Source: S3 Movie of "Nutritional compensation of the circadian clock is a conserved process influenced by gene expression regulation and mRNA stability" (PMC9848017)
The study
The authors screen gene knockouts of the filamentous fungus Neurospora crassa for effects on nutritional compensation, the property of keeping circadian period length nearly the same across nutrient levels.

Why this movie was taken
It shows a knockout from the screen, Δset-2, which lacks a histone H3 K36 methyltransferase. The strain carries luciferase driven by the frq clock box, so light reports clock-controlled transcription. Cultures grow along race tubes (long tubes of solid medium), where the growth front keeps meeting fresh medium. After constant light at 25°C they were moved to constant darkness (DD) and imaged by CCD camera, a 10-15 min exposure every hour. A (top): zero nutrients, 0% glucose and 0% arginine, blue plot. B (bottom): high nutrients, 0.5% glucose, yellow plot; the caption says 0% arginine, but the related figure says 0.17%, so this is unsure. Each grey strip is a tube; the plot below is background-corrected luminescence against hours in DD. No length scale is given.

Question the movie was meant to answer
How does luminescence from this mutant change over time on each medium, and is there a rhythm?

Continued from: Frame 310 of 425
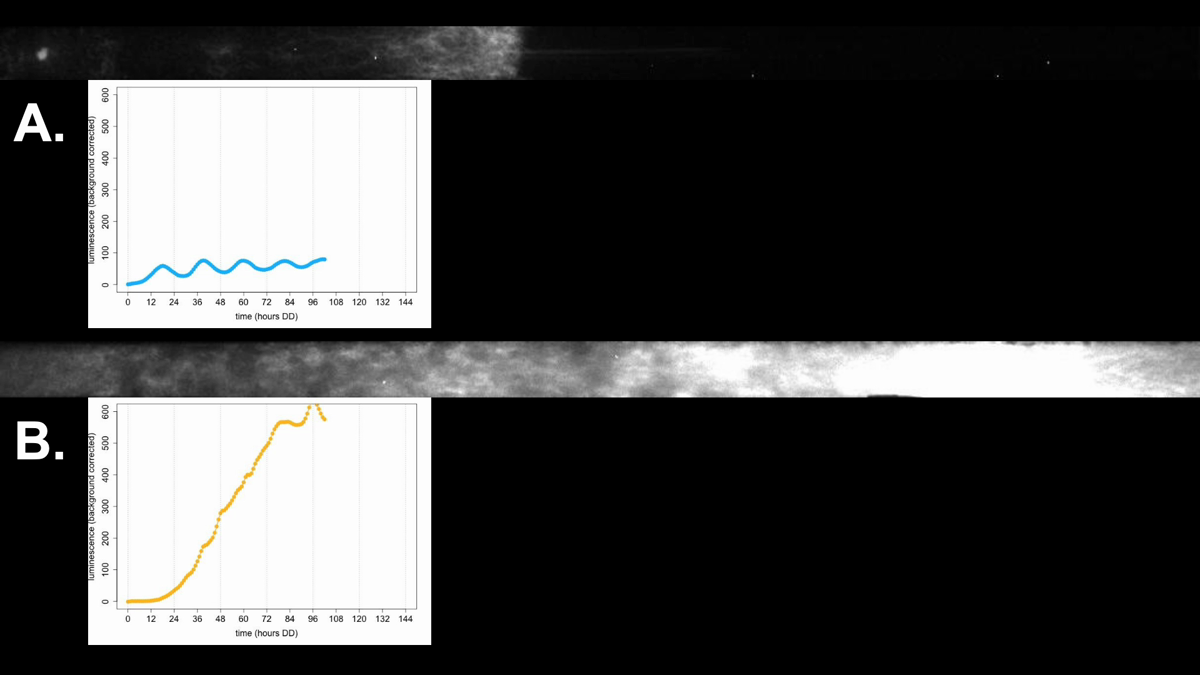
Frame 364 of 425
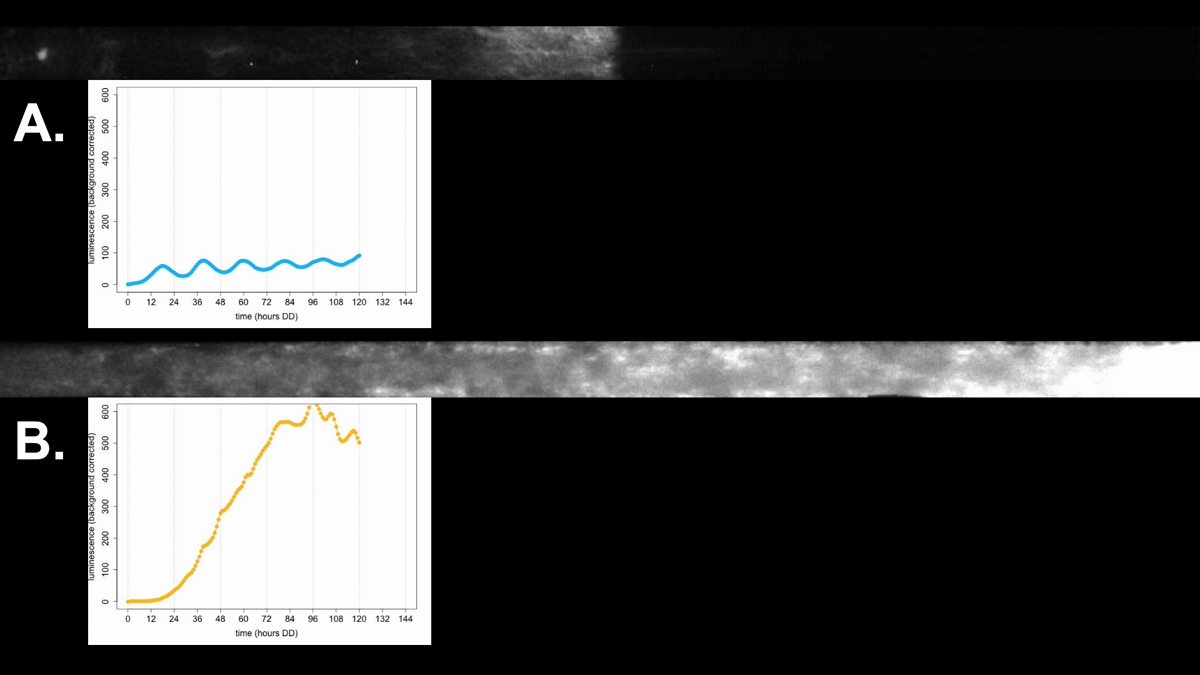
Starved Δset-2 still cycles: clock-box output crests near 80 at about 101 h, falls to just over 60 by 111 h, then climbs past 90 by 120 h, higher than any earlier peak. Successive crests and troughs are each about 20 h apart, so FRQ feedback on the White Collar complex probably continues. The leading hyphae dim and rebrighten while advancing steadily, but at the very front they shine no brighter than at 101 h. The higher crest comes from a longer stretch of hyphae behind them that stays lit, so it is not a sign of a stronger clock.

With glucose, output drops unevenly to about 500, with bumps near 105 and 117 h. The trailing edge of the bright band moves about 2.5 times as fast as the starved front. Established hyphae do not move, so this fall is real dimming: between about 100 and 112 h most mycelium from the inoculum end to the middle of the strip loses a fifth to a half of its light, with no new front to replace it. Several stretches then recover to a small crest near 118-119 h, including the oldest, whose crests have come every 18-21 h since 61 h. The 105 h bump does not fit that spacing. The recovery suggests a weak rhythm in parts of this colony; the general dimming could equally be spent glucose, luciferin or oxygen.

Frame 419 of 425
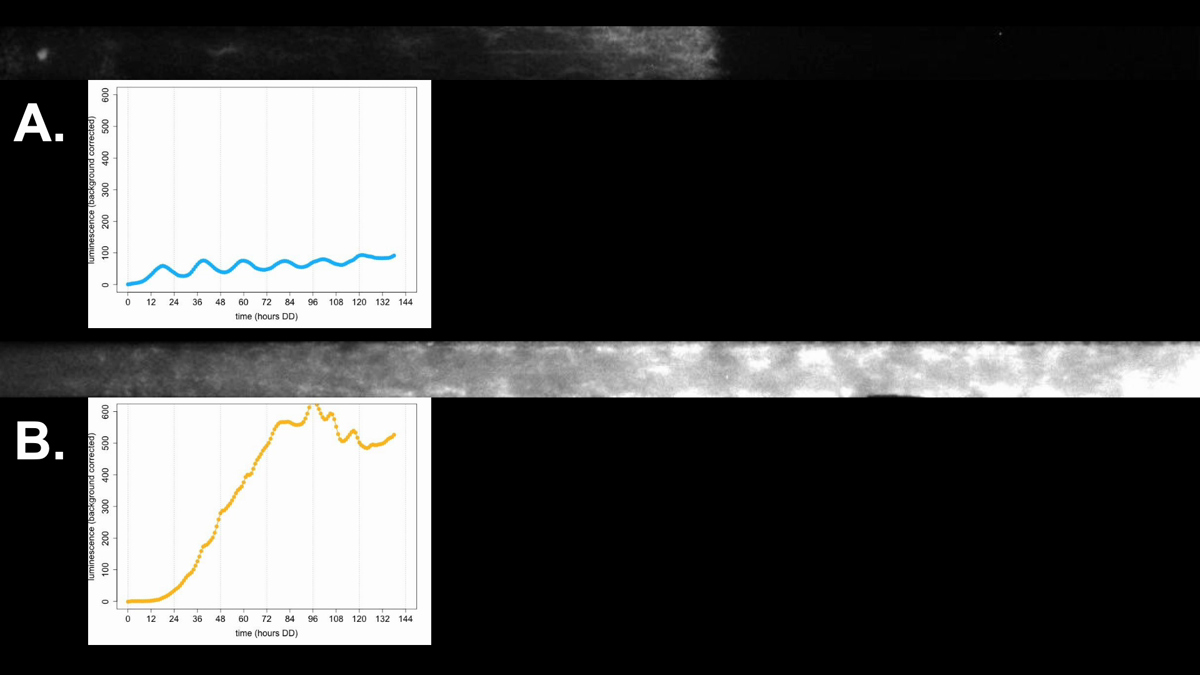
Starved Δset-2 completes a sixth peak, but its colony-wide rhythm is now shallow. Clock-box output crests just above 90 at about 121 h, 20 h after the fifth peak, sinks only about a tenth to a trough near 131-132 h, and is back near 90 by 138 h. The timing holds, so FRQ feedback probably continues. The front advances steadily and dims by about a fifth, while mycelium well behind it, which now gives nearly two-fifths of the light, hardly changes. Hyphae laid down after the crest are still brightening to about 131 h, when those behind them are fading. The shallow dip therefore comes partly from steady older light and partly from hyphae out of step, though lingering luciferase and weaker repression are still possible.

With glucose, output bottoms near 485 at about 124 h, then climbs unevenly to about 525. The front is out of view, so this gain comes from established mycelium, which rebrightens by about 15-30% in stationary patches along the middle of the strip. The oldest mycelium stays dim, sinking again to a low near 127 h and making only a slight rise to about 135 h, so any local rhythm there is now almost gone. Local changes in promoter activity or in metabolic and reporter supply could cause the rebrightening; no colony-wide circadian cycle emerges.

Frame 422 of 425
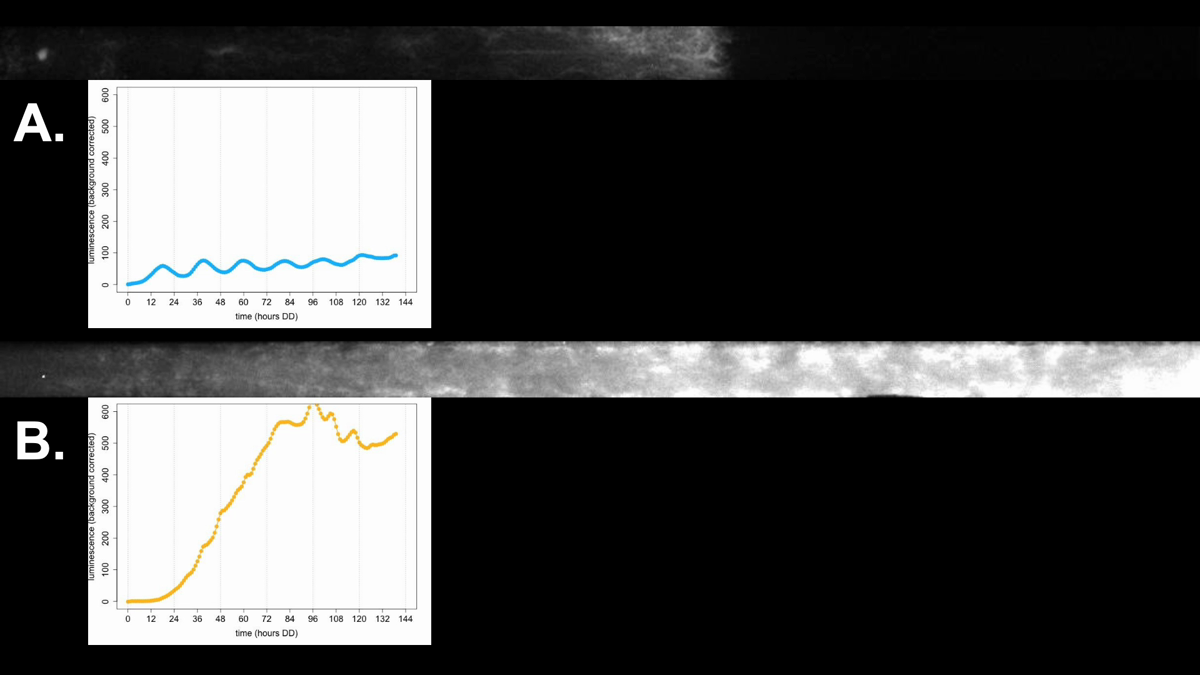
Neither culture changes course in this hour. Starved Δset-2 hyphae push their front slightly further onto fresh agar, and clock-box output stays just above 90, still on the seventh upswing. One hour is only about a twentieth of this clock's cycle, so the small step is what slow release of the White Collar complex from FRQ would give, but it cannot show whether a seventh crest will form on time or how high it will reach.

With glucose, output edges up to about 530. The established mycelium keeps its bright and dim patches in the same places, and no wave of light passes along the tube. The patches therefore probably reflect lasting local differences in hyphal density, metabolism or reporter supply more than a travelling clock phase. The slow rise since about 124 h still lacks a following crest, so it adds no evidence for a circadian rhythm.

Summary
In wild-type *Neurospora*, the White Collar complex drives *frq*, and FRQ with FRH and casein kinase 1 inhibits that complex until FRQ is inactivated. Clock-box luciferase reports this cycle, together with the amount and metabolic state of the mycelium.

Starved Δset-2 starts near zero, then crests at about 18, 39, 60, 81, 101 and 121 h in darkness, with a seventh rise under way at about 139 h. At first the whole colony cycles in one phase; later, light changes mostly in hyphae just behind the front while older mycelium stays dim. FRQ repression and release probably continue, but the fall from crest to trough shrinks from about half to a tenth.

With glucose, hyphae advance about 2.5-4 times faster. Output climbs from about 14 h to 565 at 79 h, plateaus, and passes the plot's top near 96 h. After the front leaves view, established mycelium dims and output falls unevenly to about 485 at 124 h, then recovers to about 530.

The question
The movie answers this in good part. Starved Δset-2 is clearly rhythmic, with a period of about 20-22 h (frames 113, 249, 310 and 422); its leading hyphae dim while still advancing, so growth alone cannot explain the cycle. With glucose, the colony's output rises without a circadian trough (frames 113 and 249) and later bumps are irregular, so no convincing colony-wide rhythm appears. The study's wild-type movie makes this meaningful: on glucose, wild type crests about every 20 h and loses half or more of its light each time while growing, so growth does not hide a rhythm of normal depth. Display saturation does not limit the plotted trace. A shallow rhythm may survive: the oldest glucose mycelium brightens and dims with crests near 61, 79, 97-100 and 118 h. One tube per medium cannot prove that loss of SET-2 causes the difference. Nor does bright clock-box light show WC-independent *frq* transcription, which this reporter may not read.

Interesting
1. Starved crests keep their spacing while troughs rise from about 27 to above 80. Steady light from a lengthening stretch of older hyphae explains part, but the youngest hyphae also swing less, from about half to about a fifth. Out-of-step hyphae, stable luciferase or weaker repression could add to this. Tracking small regions of fixed hyphal age, with a shorter-lived luciferase, would separate these.

2. The weak swings at the inoculum end of the glucose tube (frames 210, 249, 310 and 364) have a spacing of about 19 h, but they damp and are clear only in that stretch. They may be a residual clock in ageing, glucose-depleted mycelium, or a local metabolic change. Confidence is moderate that they recur, low about the cause. Measuring old mycelium alone in several tubes would test this.

3. With glucose, the brightest mycelium trails the front by about 16-19 h of growth and moves with it, and at 37-40 h a bright patch runs backward four to five times faster than the front. I am fairly sure of both, not of their causes. Hyphal thickening, reporter build-up, oxygen or luciferin supply are candidates; a constitutive luciferase of another wavelength would help.

4. In the wild-type movie the starved front is about as fast as the glucose front, so the slow starved growth here may itself be a Δset-2 trait; replicate tubes would show this.

